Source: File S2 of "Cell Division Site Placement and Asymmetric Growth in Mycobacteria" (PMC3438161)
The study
The authors use live-cell time-lapse microscopy of Mycobacterium smegmatis, a rod-shaped bacterium that elongates from its tips and has no apparent Min system, to study how the division site is chosen and how the cells grow.

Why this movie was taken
It follows a cell-wall marker in living cells, because earlier data came from static images. The strain is M. smegmatis mc2 155 carrying a tetracycline-inducible fusion of M. tuberculosis PBP1a to mCherry, induced with 20 ng/ml tetracycline for 3.5 h before imaging and kept under tetracycline in agar medium at 37°C. Red is PBP1a-mCherry, a peptidoglycan-synthesis enzyme chosen to mark sites of wall synthesis and the septum. The transmitted-light (phase contrast) image appears to be the blue layer, with cells dark. Single panel, widefield. One image every 10 min; the printed clock (h:min:s) runs from 00:00:24 to 05:00:45. There is a mark at lower right, but no scale is stated.

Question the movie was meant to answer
Where is PBP1a-mCherry in the cell over time, and how does its position relate to where and when the cell divides?

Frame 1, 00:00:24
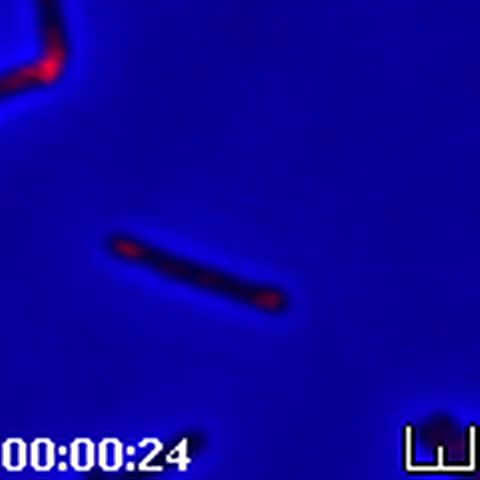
Mycobacterium smegmatis builds its wall at its ends: in earlier work, new peptidoglycan is inserted near the poles rather than along the side walls, with the older pole often growing faster. To divide, the cell must move synthesis to an internal site, where FtsZ normally organises a septum that is later split into two new poles. With no apparent Min system to keep FtsZ away from the ends, how that site is chosen is open. PBP1a is a bifunctional enzyme that polymerises glycan strands and crosslinks their peptides, so the mCherry fusion should show where this machinery gathers, though it reports the enzyme's location, not its activity, and it is an induced extra copy.

The central rod is a single undivided cell with PBP1a concentrated just inside both poles, as expected for tip growth. Two much fainter patches lie along its middle, but no sharp transverse band or constriction marks a septum, so it is probably between divisions. A neighbour is sharply bent, with its strongest PBP1a signal at the angle. This is probably a pair of sisters that have just divided and are hinged at their new poles, the enzyme left over from the septum, although a bent or branching single cell is possible.

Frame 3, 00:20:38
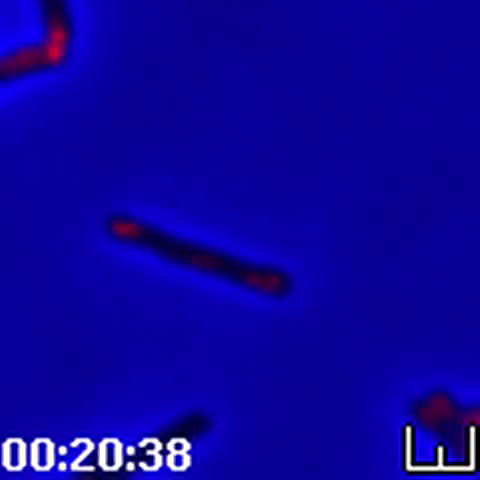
The central cell still keeps most of its PBP1a at the two poles, so it is probably still in its elongation phase. It has lengthened by only a few percent at most, too little to tell whether one pole is growing faster.

Of its two faint internal patches, the one just past midcell has persisted in roughly the same place, while the other is no longer distinct. A patch that holds its position could be the first recruitment of wall-synthesis enzymes to a future division site, probably downstream of FtsZ, which is not labelled here. It could equally be membrane-bound enzyme diffusing along the side wall. It is still a diffuse smear, with no transverse band or constriction, so septation has not visibly begun. Brightness rose and fell in several cells together, which suggests focus changes rather than new enzyme.

The bent neighbour keeps its strongest PBP1a at the angle, still consistent with joined sisters but not proof of it.

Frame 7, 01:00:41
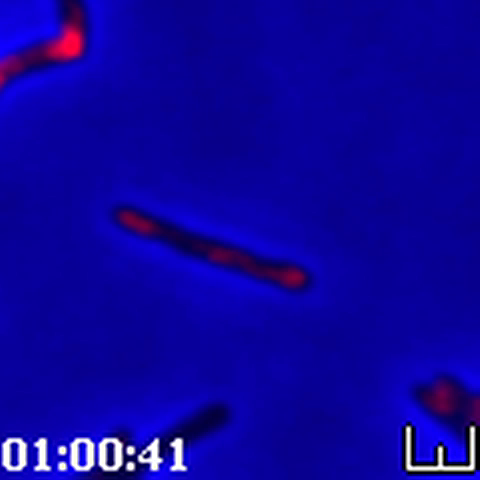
The central cell is still elongating, with PBP1a concentrated at both poles while a weaker internal pool persists. It has lengthened by roughly 7% in 40 min, slow for this species, which in other work doubles in about three hours; recovery on agar or the extra PBP1a could be slowing it. Both segments flanking the internal patch seem slightly longer, as growth from two tips would predict, but the gain is too small to compare the poles.

The internal patch has kept its relative position just past midcell, which favours a local assembly site over randomly diffusing enzyme. It remains elongated, sometimes trailing toward the nearer pole, with no transverse band or constriction, so septation is not evident.

At the neighbour's angle, PBP1a has grown stronger and stays strong even as the central cell's signal dips, so focus alone is an unlikely cause. If these are sisters, their new poles are probably retaining or recruiting wall-synthesis enzymes; a bend or emerging branch remains possible.

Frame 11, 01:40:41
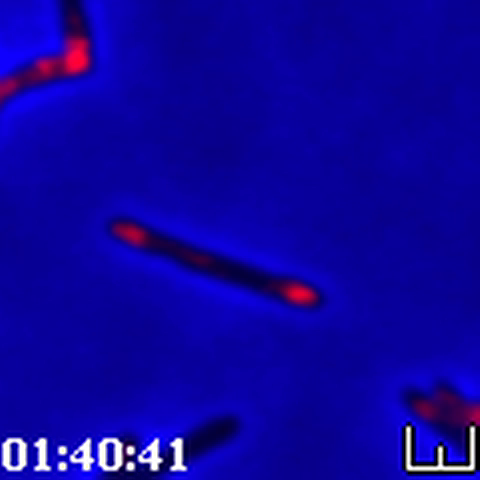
The central cell is still elongating with most of its PBP1a at the two poles, and has gained roughly another 8% in 40 min, about the same slow pace as before. No constriction or transverse band has formed, so septation has still not visibly begun.

The internal PBP1a did not keep its place. It spread along the middle, gathered closer to the nearer pole, then faded there, leaving a faint streak just on the other side of midcell. This weakens my earlier reading of a fixed assembly site; mobile, membrane-bound enzyme is now more likely, perhaps exchanging with the polar pools. A site already marked by FtsZ would be invisible here. The latest brightening of one pole follows a dim frame, so it does not establish faster growth at that end.

The neighbour's angle remains PBP1a-rich, and one arm now carries a separate patch beside it. No visible separation settles whether these are sisters.

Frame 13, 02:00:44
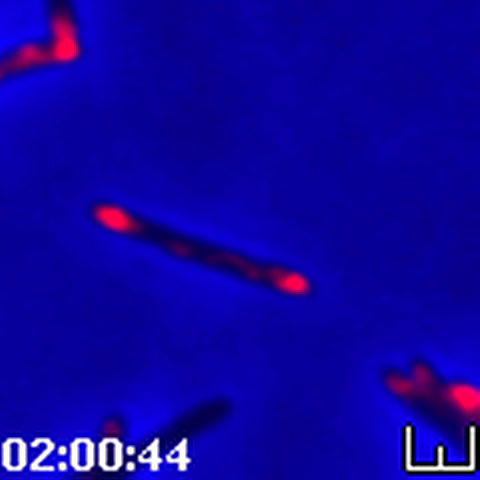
The central cell remains in polar elongation, with PBP1a now concentrated about equally at both ends. The pole that was dimmer has caught up, so the earlier imbalance was transient and gives no sign of a dominant growing end. Other cells brightened too, so part of this is probably focus. The cell gained about 4% in length in 20 min, much the same pace as before.

Its internal PBP1a is still rearranging: it spread thinly along the middle, then resolved into a small patch on one side of midcell and a wavy streak running from the other side toward the pole. The weak gap between them lies near midcell. This supports a mobile side-wall pool, perhaps membrane-bound enzyme moving among scattered synthesis sites, over a committed septum. No transverse band or constriction is visible.

At the bent neighbour's angle, PBP1a now extends into both arms, but no separation is visible. The visible part of another cell carries almost no signal, probably reflecting uneven expression of the induced fusion.

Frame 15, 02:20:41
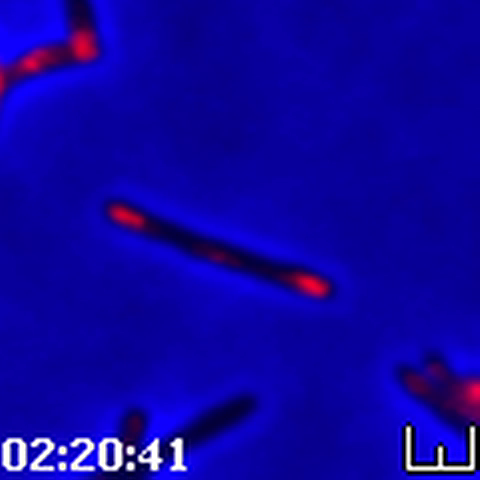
The central cell is still elongating from PBP1a-rich poles, but its weak internal pool has drawn in toward the middle. The wavy streak that ran toward one pole has cleared. Two faint patches flanking midcell have given way to one short, elongated patch centred close to midcell, filling the gap I noted there. This could be early recruitment of wall-synthesis enzymes to a future septum, probably guided by unlabelled FtsZ. The same pool has shifted before, though, and the patch lies along the cell axis with no transverse band or constriction, so chance clustering of mobile enzyme remains possible. It would have to persist here and sharpen to count as a division site.

The cell has lengthened by roughly 5%, in line with its earlier pace. Both poles dimmed along with other cells, so this is probably focus rather than loss of enzyme.

The bent neighbour's arms are still joined, and one now holds a more distinct PBP1a patch away from the angle, possibly its own internal assembly site.

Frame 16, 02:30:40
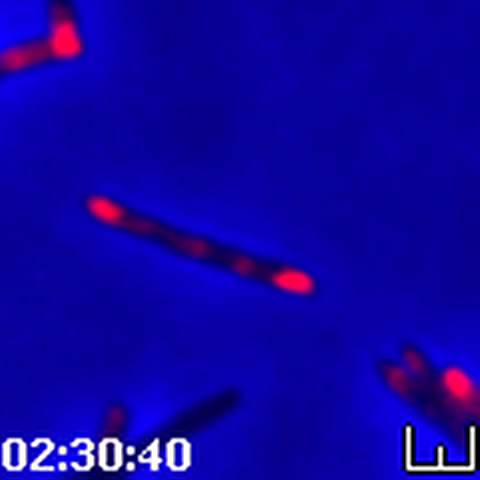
The central cell still builds from its poles, where PBP1a is strongest, and now carries several weaker pools between them. The midcell patch has kept its relative position for 10 min, almost exactly halfway along, and looks rounder, though a tail still runs toward one pole. Persistence at midcell is what early recruitment to a division site would require. However, a second patch of similar strength now sits about two-thirds of the way along, with a fainter one about a quarter of the way from the opposite pole, so midcell is not yet singled out. Scattered side-wall clusters of mobile enzyme explain this at least as well. Neither patch is a sharp transverse band, and no constriction is visible.

PBP1a brightened in all labelled cells while the unlabelled neighbour stayed dark, so sharper focus probably accounts for much of the gain and may have revealed the extra patches. Length changed by only about 1%, within error. The bent neighbour's arms remain joined at their PBP1a-rich angle.

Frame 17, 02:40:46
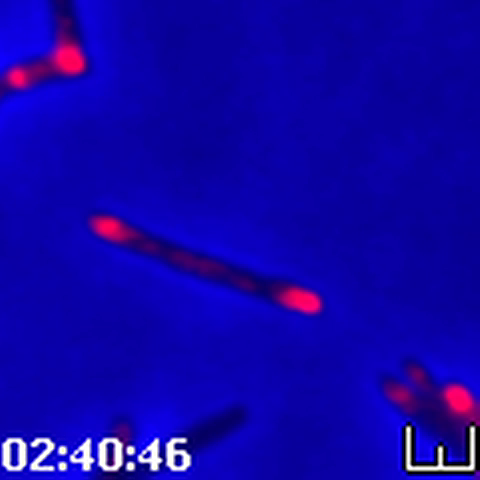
The central cell is still elongating from its PBP1a-rich poles, and it has not settled on a division site that PBP1a reveals. The rounded midcell patch has loosened into a faint, uneven streak through the middle third, and the patch two-thirds of the way along has thinned and stretched along the cell axis. Slightly poorer focus may blur them, but neither has sharpened as a forming septum should. This weakens the case for early midcell recruitment and favours mobile, membrane-bound enzyme that clusters only briefly. No constriction is visible, and the roughly 2% length gain is near measurement error.

The bent neighbour behaves differently: the PBP1a patch in one arm has become compact and much brighter while the central cell's internal signal weakened, so a shared focus change is unlikely to explain it. Wall-synthesis enzymes are probably gathering at a stable internal site there, perhaps a new septum, though the arm's far end is out of view, so its midcell cannot be judged. The arms remain joined at their PBP1a-rich angle.

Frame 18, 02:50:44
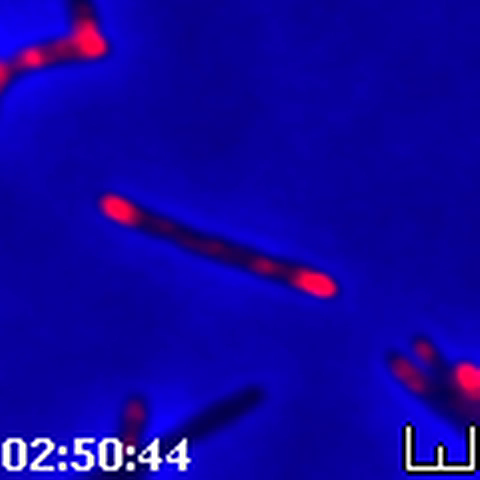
The central cell is still elongating from its PBP1a-rich poles, but its internal enzyme is now clearest off-centre. The patch about two-thirds of the way along has kept its relative position for 20 min and, after thinning, has become compact and brighter, while the midcell streak has faded to a weak spot. Neighbours did not all brighten, so focus alone is an unlikely cause. Wall-synthesis enzymes may be gathering at an asymmetric division site, perhaps guided by unlabelled FtsZ. Its renewed sharpness tempers my emphasis on brief clustering, but the patch is still far weaker than the poles and earlier ones dispersed. No constriction is visible, and the 2–3% length gain is small.

In the bent neighbour, the arm's patch holds its distance from the angle but is dimmer, so place is better supported than steady accumulation. More of this arm is now in view, with a second bend and more PBP1a farther along, possibly another pole or junction. No separation is visible at the angle.

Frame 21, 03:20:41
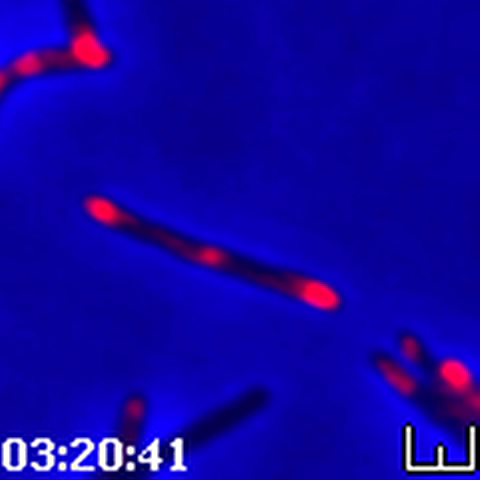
The central cell has drawn its most distinct internal PBP1a to midcell, making this its strongest candidate division site so far. The midcell pool stayed faint and irregular for about 20 min, then appeared in the last 10 min as one compact patch almost exactly halfway along, while the patch two-thirds of the way along disappeared. My suggestion of an asymmetric site now looks wrong, since that patch did not last. In the last step, midcell's share of the PBP1a between the poles rose from about two-fifths to three-fifths, which sharper focus would not by itself produce. A faint midcell pool had persisted meanwhile, so synthesis enzymes are probably being recruited there, perhaps by unlabelled FtsZ; brief clustering of mobile enzyme remains possible until the patch persists.

PBP1a is still strongest at both poles, and the cell has lengthened by about 8% in 30 min, so tip growth probably continues as the internal site assembles. No constriction is visible.

The bent neighbour keeps its arm patch, now broader. At its angle, the PBP1a-rich end of one arm now bulges about half a cell width past the other arm. A new pole is probably starting to grow there, or a branch; the arms have not visibly separated.

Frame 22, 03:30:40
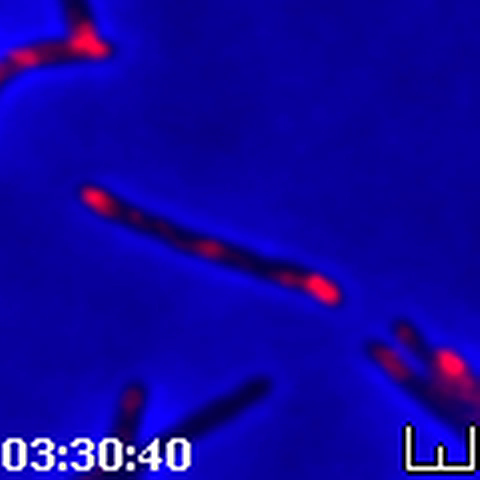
The central cell has kept PBP1a at midcell for a second frame, still almost exactly halfway along, so this remains its best candidate division site. The patch is dimmer and slightly drawn out along the cell axis, but the poles and the neighbours' signals dimmed too, so focus probably accounts for much of that. Holding position supports recruitment to a local site, perhaps one marked by unlabelled FtsZ. Ten minutes is not decisive, however, because an earlier midcell patch lasted that long and then dispersed.

A weaker PBP1a patch has separated from the diffuse signal beside one pole, with fainter spots toward the other. These are probably enzyme moving between polar and side-wall sites, not rival septa. The cell gained roughly 2% in length with both poles still enriched, consistent with continuing tip growth. No constriction is visible.

In the bent neighbour, PBP1a at the angle reaches into one arm and into the short tip that projects past it. The tip has lengthened slightly, as an active pole would. The arms have not visibly separated, and the arm patch persists.

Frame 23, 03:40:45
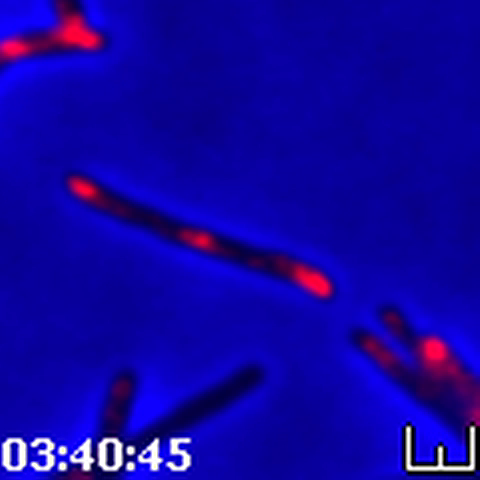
The central cell is now concentrating PBP1a at midcell more convincingly. The patch has stayed almost exactly halfway along for 20 min and has brightened, while the poles gained little or nothing, so better focus is an unlikely full explanation. Its recovery also argues against bleaching as the main cause of the last dimming. Synthesis enzymes are probably being captured at a fixed site, perhaps organised by unlabelled FtsZ. The patch has a bright core with a weaker shoulder toward one pole, so enzyme may still be gathering along the axis. No constriction is visible.

The separate patch beside the other pole has dispersed into diffuse signal and a faint spot farther inward, supporting transient side-wall enzyme rather than a rival septum. Both poles remain enriched and the cell gained roughly 2–3% in length, so tip growth probably continues alongside midcell recruitment.

The bent neighbour's PBP1a-filled tip now projects about a cell width past the arm it meets, so the pair is turning from a bend into a T. The arm patch keeps its distance from that junction, where no separation is visible.

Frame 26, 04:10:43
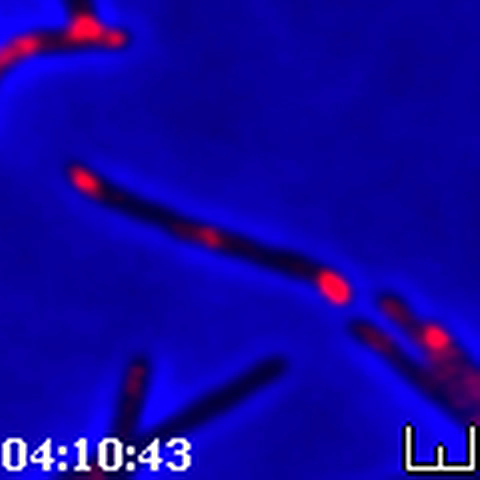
The central cell has held its internal PBP1a at midcell for about 50 min since the compact patch appeared, longer than any earlier patch. As the cell gained roughly 7% in length, the patch stayed almost exactly halfway along. Mobile clusters would be unlikely to track midcell this well, so capture at a division site, perhaps by unlabelled FtsZ, is now better supported. It has narrowed to a small, weak spot trailing a faint streak; general dimming after two brighter frames may explain its lower intensity. No full transverse band or constriction is visible.

One pole now holds a compact, brighter cap while the diffuse enzyme behind it has cleared, but this does not establish faster growth there.

The bent neighbour is better read as a T than a simple angle: a short tip has lengthened beyond the junction, and its PBP1a has resolved from the junctional pool. This is probably a new pole growing past its sister, or a branch.

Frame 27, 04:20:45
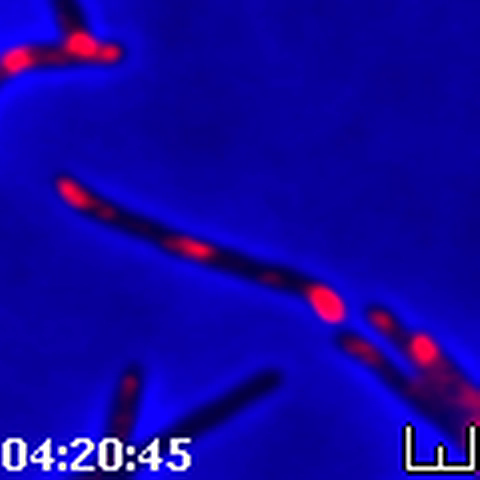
The central cell is keeping PBP1a at midcell and the pool there is strong again, so last frame's weak spot was probably poorer focus or a brief dip, not loss of the site. The bright core is still close to halfway along, about an hour after the compact patch first appeared, which continues to favour capture at a division site. Other cells brightened too, so the gain does not prove new recruitment. The patch is stretched along the axis with a tail toward one pole. That does not count against a division site, because in another recording of this strain a midcell pool stayed longer than wide for some three hours and the cell then divided there. No constriction is visible.

Weak spots near one pole and about three-quarters of the way along are probably mobile side-wall enzyme. Both poles remain enriched and the cell gained roughly 3%, so tip growth probably continues.

The T-shaped neighbour's arm patch is compact and bright again, still separate from the junction. Its short tip did not measurably lengthen, and the arms remain joined.

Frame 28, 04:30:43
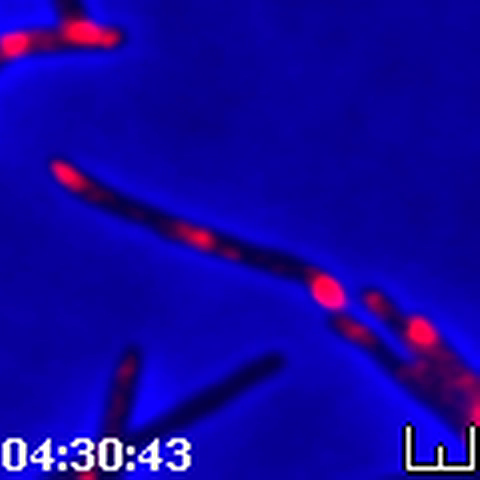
The central cell is still holding PBP1a at midcell, about 70 min after the compact patch appeared. Its core is about as bright and as long as 10 min ago, with a tail still reaching toward one pole and a weak separate spot now on the opposite side. The pool's share of the PBP1a between the poles is unchanged, so the site has kept its enzyme. The core remains within a few percent of halfway as the cell gained roughly 3% in length, so capture at a division site is still the best reading. The flanking enzyme is probably exchanging with that site. The spot three-quarters of the way along has faded, and the new spot could be the same enzyme moved inward or a separate cluster; 10 min sampling cannot tell. No constriction is visible, and both poles stay enriched, consistent with continued tip growth.

The T-shaped neighbour's junctional PBP1a now spreads toward its short tip, which has lengthened by a fraction of a cell width, as a growing pole or branch would. Its arm patch persists and the arms remain joined.

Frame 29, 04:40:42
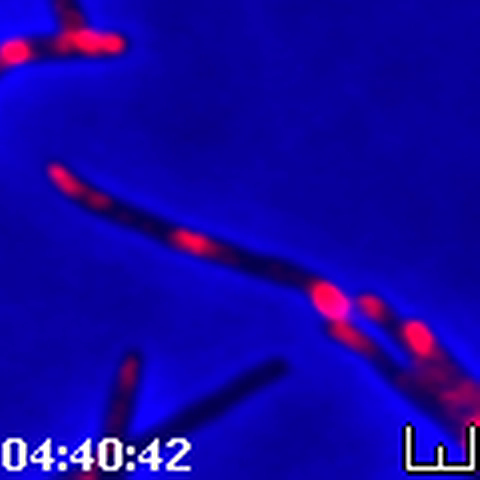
The central cell's midcell PBP1a is now its brightest so far and still within a few percent of halfway, about 80 min after the compact patch appeared. The separate spot on the far side has gone, the core has moved slightly toward the side where its tail lay, and the weak tail now points the other way. Enzyme is therefore probably still rearranging around a held site. The pool has gained on the free pole since it first appeared, so recruitment seems to be progressing even though its outline keeps changing. It remains longer along the axis than it is wide, and no constriction is visible.

Both poles stay enriched as the cell gains roughly 3–4% in length, so tip growth probably continues. One pole has thinned to a narrower cap with a separate spot behind it, while the other has reached the tips of adjacent cells.

The T-shaped neighbour's PBP1a now fills its short tip more strongly, as expected for a growing pole or branch, though it lengthened only slightly in these 10 min. Its arm patch persists and the arms remain joined.

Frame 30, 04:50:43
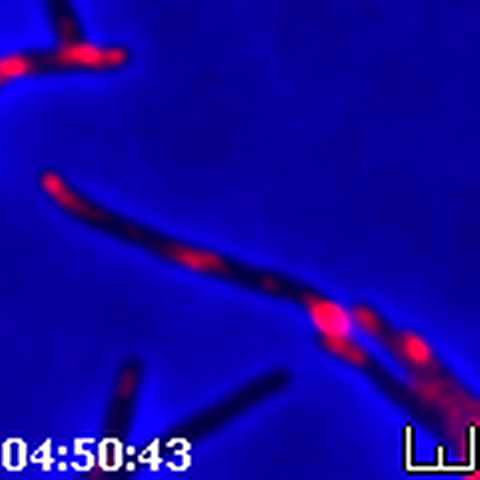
The central cell still holds PBP1a at midcell, about 90 min after the compact patch appeared, but the pool has loosened into a dimmer streak along the cell axis. Its core has stayed within a few percent of halfway, so the site itself seems stable while the enzyme there keeps rearranging, probably by exchange with a mobile membrane pool. The far pole, the T-shaped neighbour's tip and its arm patch also dimmed, so poorer focus may explain part of the weakening. The pool's share of the PBP1a between the poles has not fallen, which also argues against loss of the site. No constriction is visible.

The separate spot behind the thinner pole has largely cleared, and a faint one has appeared about three-quarters of the way along, as it did 30 min ago. Such short-lived spots look like side-wall enzyme, not rival septa. Both poles remain enriched, but length rose by only 1–3%, near error.

In the T-shaped neighbour, the short tip lengthened again, by about a fifth of a cell width, while its PBP1a weakened and partly separated from the junctional pool. The tip is probably still growing, so a dimmer signal here need not mean slower growth; the arms remain joined.

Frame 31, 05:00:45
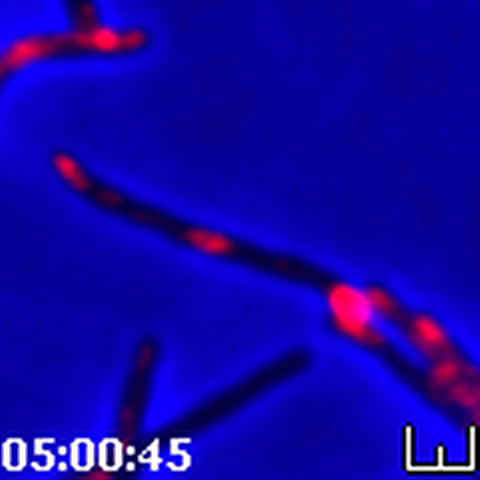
The central cell still holds PBP1a at midcell about 100 min after the compact patch appeared, and the loose streak has regathered into a slightly shorter, brighter, sharper-edged pool within a few percent of halfway. The T-shaped neighbour's arm patch dimmed and spread over the same interval, so shared focus is an unlikely full explanation. This supports a held site, probably marked by unlabelled FtsZ, where enzyme is captured while some exchanges with the membrane around it. No constriction is visible, so the movie ends before this cell visibly divides. That is not unusual for this strain: in another recording, a midcell pool was present for about three hours before the cell divided there.

The cell gained at most about 3% in length, and the end overlapping adjacent cells is too uncertain to compare the poles. The spot three-quarters of the way along has nearly gone, while faint ones lie behind the free pole, consistent with mobile side-wall enzyme.

The T-shaped neighbour's junctional PBP1a has contracted to a compact spot, while its short tip has lengthened again and now projects about two and a half cell widths past the arm. Its growth has continued through changes in PBP1a brightness, as expected for an active pole or branch. The arms remain joined.

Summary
Mycobacterium smegmatis elongates by building wall near its poles, and to divide it must also bring synthesis enzymes to an internal site. Throughout the movie, the central cell kept most of its PBP1a at both poles while lengthening about 1.9-fold in 5 h, slower than the usual 3–4 h between divisions (PMC6978421). Its elongation is polar: two slight bends in the body stayed nearly the same distance apart while the segments beyond them lengthened about equally on both sides.

Until about 03:10, weak internal PBP1a patches formed, shifted and dispersed, including an off-centre one near 02:50. They probably reflect mobile, membrane-bound enzyme. A faint midcell pool was present among them from about 02:20.

At 03:20 that pool condensed into a compact patch at midcell. It stayed within a few percent of halfway for about 100 min. Its outline changed repeatedly, but its share of the internal PBP1a rose from about two-fifths at 03:10 to roughly three-quarters by the end, while the poles stayed enriched. This suggests capture at a division site, perhaps marked by unlabelled FtsZ. No constriction or separation appeared by 05:00.

A bent neighbour kept PBP1a at its angle. A tip began to project there by about 03:00, made the pair T-shaped between 03:40 and 04:10, and was still growing at 05:00.

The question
The movie answers this partly. Location is clear: PBP1a is polar from 00:00 to 05:00, with changeable internal patches early (02:00–02:50) and a lasting midcell pool from 03:20, well shown at 04:20 and 05:00. Midcell recruitment therefore adds to polar enrichment rather than replacing it.

The link to division is not shown here. The central cell never visibly constricts or splits, so the midcell pool is a candidate division site and the delay to division exceeds about 100 min. In another recording of this strain, a similar diffuse signal condensed near midcell, lasted about three hours, and the cell then notched and hinged at that spot, which supports the reading. The neighbour's enriched angle could be a past division site, but its division was not filmed. One well-followed cell cannot establish a rule.

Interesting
1. The midcell pool marks one place on a body that is not growing. It kept its position relative to the body bends, and because both ends grew about equally that place stayed at midcell. The site could be a fixed wall or membrane mark holding FtsZ, or be continually re-centred between the poles. Persistence is well supported; the cause is a guess. FtsZ co-labelling in cells whose poles grow unequally would separate these.

2. Brighter PBP1a did not bring clearly faster growth. The poles matched at 02:00, but by 04:20 one carried a broader, brighter cap, before it met adjacent cells. Up to 04:30 the two ends had added nearly equal length, with at most a small late excess on the brighter side. Enzyme amount may not limit tip growth, or the cap may include inactive extra copies. Pulse-chase wall labelling with known pole ages would test it.

3. The neighbour's PBP1a-rich angle produced a steadily growing tip. This could be a new pole sliding past its sister after a lag, as new poles in this species start slowly and then speed up (PMC6978421), or an ectopic pole, which excess PonA1 (PBP1) can induce (PMC4483258). In another recording of this strain, sister poles bulged past each other at a fresh, PBP1a-rich division site, which favours the first. The outgrowth is sure, its origin unresolved. A membrane dye would show whether the cytoplasm is continuous, and uninduced cells would show whether PBP1a causes it.

